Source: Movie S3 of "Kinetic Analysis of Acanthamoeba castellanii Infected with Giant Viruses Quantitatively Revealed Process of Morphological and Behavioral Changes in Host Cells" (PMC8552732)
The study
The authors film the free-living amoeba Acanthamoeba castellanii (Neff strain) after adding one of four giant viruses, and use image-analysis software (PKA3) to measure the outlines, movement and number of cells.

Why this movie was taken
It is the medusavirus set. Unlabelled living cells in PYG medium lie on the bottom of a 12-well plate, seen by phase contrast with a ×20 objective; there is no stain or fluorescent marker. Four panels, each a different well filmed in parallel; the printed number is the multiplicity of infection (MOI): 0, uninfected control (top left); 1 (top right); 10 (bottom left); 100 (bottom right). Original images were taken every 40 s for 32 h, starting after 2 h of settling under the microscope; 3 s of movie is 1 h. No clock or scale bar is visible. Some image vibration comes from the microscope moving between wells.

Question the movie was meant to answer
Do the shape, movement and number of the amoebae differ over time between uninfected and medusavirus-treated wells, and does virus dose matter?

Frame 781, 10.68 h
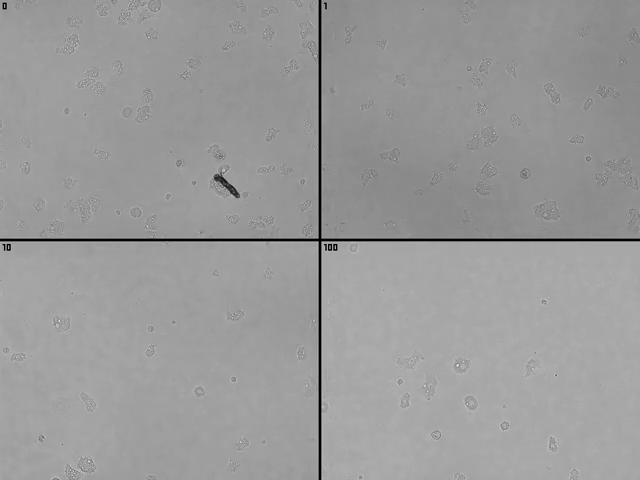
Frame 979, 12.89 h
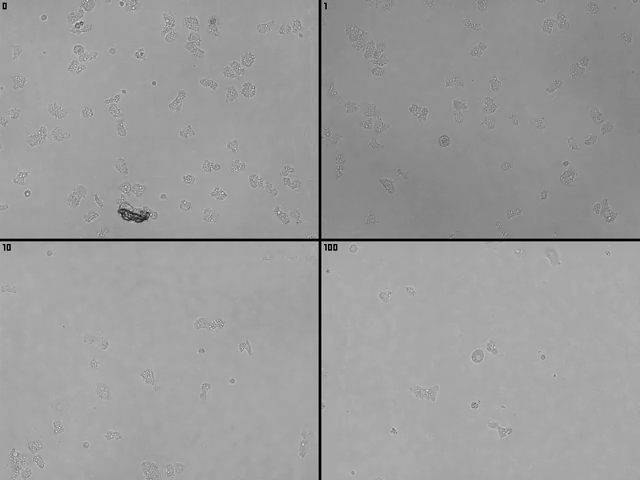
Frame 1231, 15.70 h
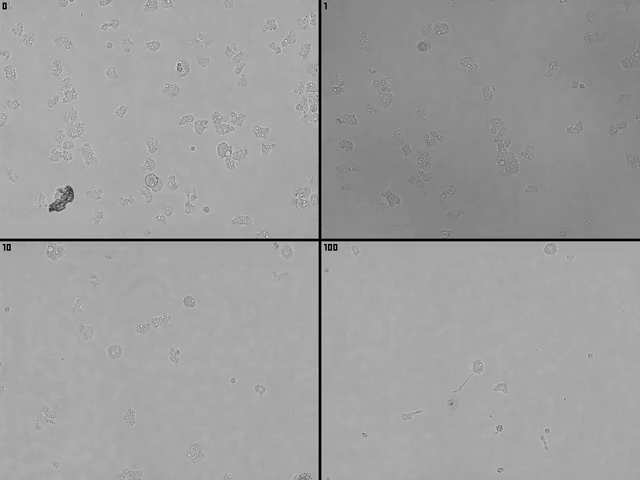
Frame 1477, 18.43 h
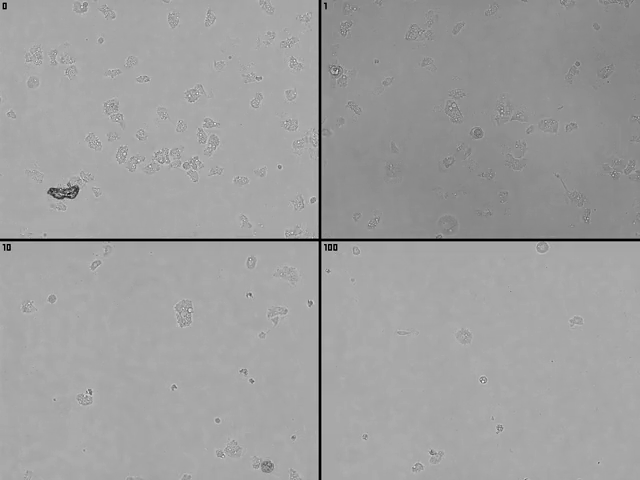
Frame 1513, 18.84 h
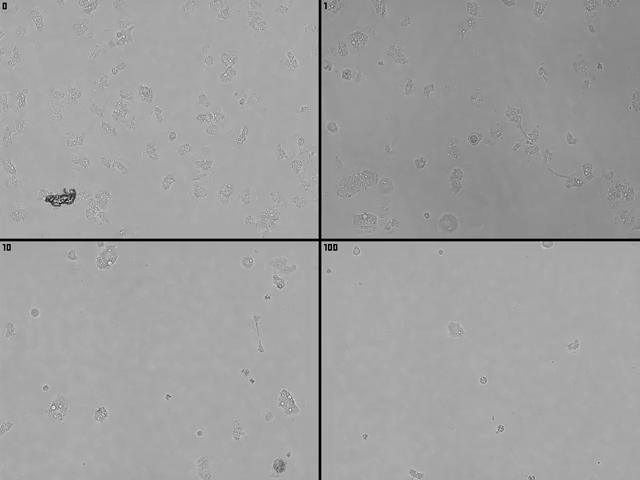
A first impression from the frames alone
A tenfold dose increase above nominal saturation still brings arrest forward by hours. Notes: ten-minute self-overlap begins to rise at about 10 h (MOI 100), 16 h (MOI 10) and 18 h (MOI 1). Established: under single-hit Poisson infection nearly every cell is already infected at MOI 10, so MOI 10 and 100 should differ less than MOI 1 and 10. The observed gaps run the other way, about 6 h against 2 h. Inference: particle number per cell may set the pace, the effective dose may be far below nominal, or uptake of many virions or stock components may impair cells directly.

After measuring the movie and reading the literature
Higher medusavirus dose stops amoebae sooner
In one well per dose, amoebae given a nominal 100 medusaviruses per cell stayed in place hours earlier than those given 10, as the paper already reports; the cause is untested, and one plausible reading is that the printed dose overstates how many cells are infected early.

The tests that would settle the cause (infected fraction, genomes per cell, inactivated virus, virus-free stock, replicate wells) are not in these movies. What is seen is one well per dose.

Seen: medusavirus-treated amoebae stay in place earlier at higher dose. Corrected for chance overlap, MOI 100, 10 and 1 keep that order without interval overlap at 4 of 4 thresholds from 0.2 to 0.5, for example 14.3, 23.4 and 29.4 h at 0.4; at 0.15 the measure fails, because MOI 100 starts high. The size filter keeps the order. The upper gap is longer than the lower in 7 of 11 linked comparisons, which leans to the first reader, but the lower gap is 3.3-8.9 h and not 2 h. The MOI 100 field averages only 5-11 cells, and rotating cells, which the paper shows, may count as static.

Untested: why. If MOI 1 infected 63% of cells at once, many should stop with the MOI 100 cells; at 14-16 h their excess static load is zero, against 0.09 at MOI 10 and 0.50 at MOI 100. The MOI 10 curve looks like a smaller share stopping rather than a later copy, in 920 of 1,000 resamples. That suits a dose that overstates early infections, which I put at 45%. Against it, the pattern is clear in only one of four viruses, MOI 1 medusavirus favours the shift (148 of 1,000 for scaling), the ratio of loads drifts from 18 to 2, and a combined delay fits better. The diffusion estimate behind it misjudges kyotovirus and mimivirus.

More virions per cell may speed arrest, since moving cells shorten their steps sooner at high dose. Stock components also rise tenfold with no control described. Sparse seeding alone is unlikely: isolated cells in four uninfected wells are static in 8-13% of observations, against 32% at medusavirus MOI 100.

Elsewhere, 1 of 3 other movies shows a long MOI 100 to 10 gap (pandoravirus), mimivirus a small one, kyotovirus none by this measure.

The source paper states and plots the dose order (Figs. 2, 3, 8), and a mimivirus paper reports dose acceleration. What remains is a tentative rereading of nominal MOI.

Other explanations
1. More virions per cell speed arrest (about 22%). For: still-moving cells shorten their steps sooner at high dose (MOI 100: 11.9, 10.6, 7.7 px by 10-14 h; MOI 10: 8.1 px at 18-22 h); a delay term improves the fit; mimivirus fits a pure 2.5-h shift. Against: pure shift loses for medusavirus MOI 10. Genomes per cell unmeasured.

2. Stock components or direct toxicity (about 15%). For: stock volume rises tenfold with no inactivated-virus or supernatant control described; objects at 2-3 h fall with medusavirus dose (26, 26, 20, 15), and the MOI 100 well is lowest in 4 of 4 sets; steps shorten and Fig. 3 falls from about 7 h. Against: firm static rise only at 14-16 h. Not excluded.

3. Small number, confined rotation or another measurement effect creates the size of the gap (about 10%). For: 5-11 cells, one field, vibration at 12-16 h, rotation. Against: cell-size filter, registration and chance correction keep the order; the paper's own tracking shows it.

4. Sparse seeding alone (about 3%). Tested in part, 10-18 h: in four uninfected wells isolated cells are no more static than crowded ones (84/654 v 384/3,097; 73/569 v 402/3,515; 51/631 v 264/3,013; 50/549 v 333/3,627), against 222/696 isolated and 205/514 crowded at medusavirus MOI 100. Counts are repeated observations, not separate cells. No truly sparse uninfected well exists.

About 5% left for causes not listed.

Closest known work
Nearest: PMC8552732 (source, opened): same wells, dose order stated and plotted. Left as new: only the argument that MOI 1 and 10 do not behave as single-hit nominal doses predict, with its scale-versus-shift fit.

PMC11285858 (passages opened): APMV half-loss of velocity 6.75 h at MOI 1, 4.54 h at MOI 10; stagnation 24 and 15 h. Same kind of effect; different viruses, no MOI 100.

PMC8557863 (passages opened): medusavirus at MOI 2.88; "a higher MOI has been reported to accelerate the infection course", and cells may be a mix of infected and uninfected at 48 h. No dose series.

PMC10100661 (passages): medusavirus at MOI 100; no dose series in those passages. PMC6988830 (passages): kyotovirus and hokutovirus, MOI 1.

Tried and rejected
Raw overlap as onset: rejected, it rises with crowding. Single threshold: rejected; 0.15 fails at MOI 100, and the gap order differs across thresholds. Debris as sole cause: disfavoured by size filter. Sparse seeding alone: disfavoured. Pure shift for medusavirus MOI 10: disfavoured, not excluded (loses 920 of 1,000). A general scaling rule for all viruses: rejected. Diffusion as a general cause: not supported by kyotovirus or mimivirus. Checks gave no output, presumed time-outs, rerun in checks. Searches on cellular and effective MOI found nothing close.

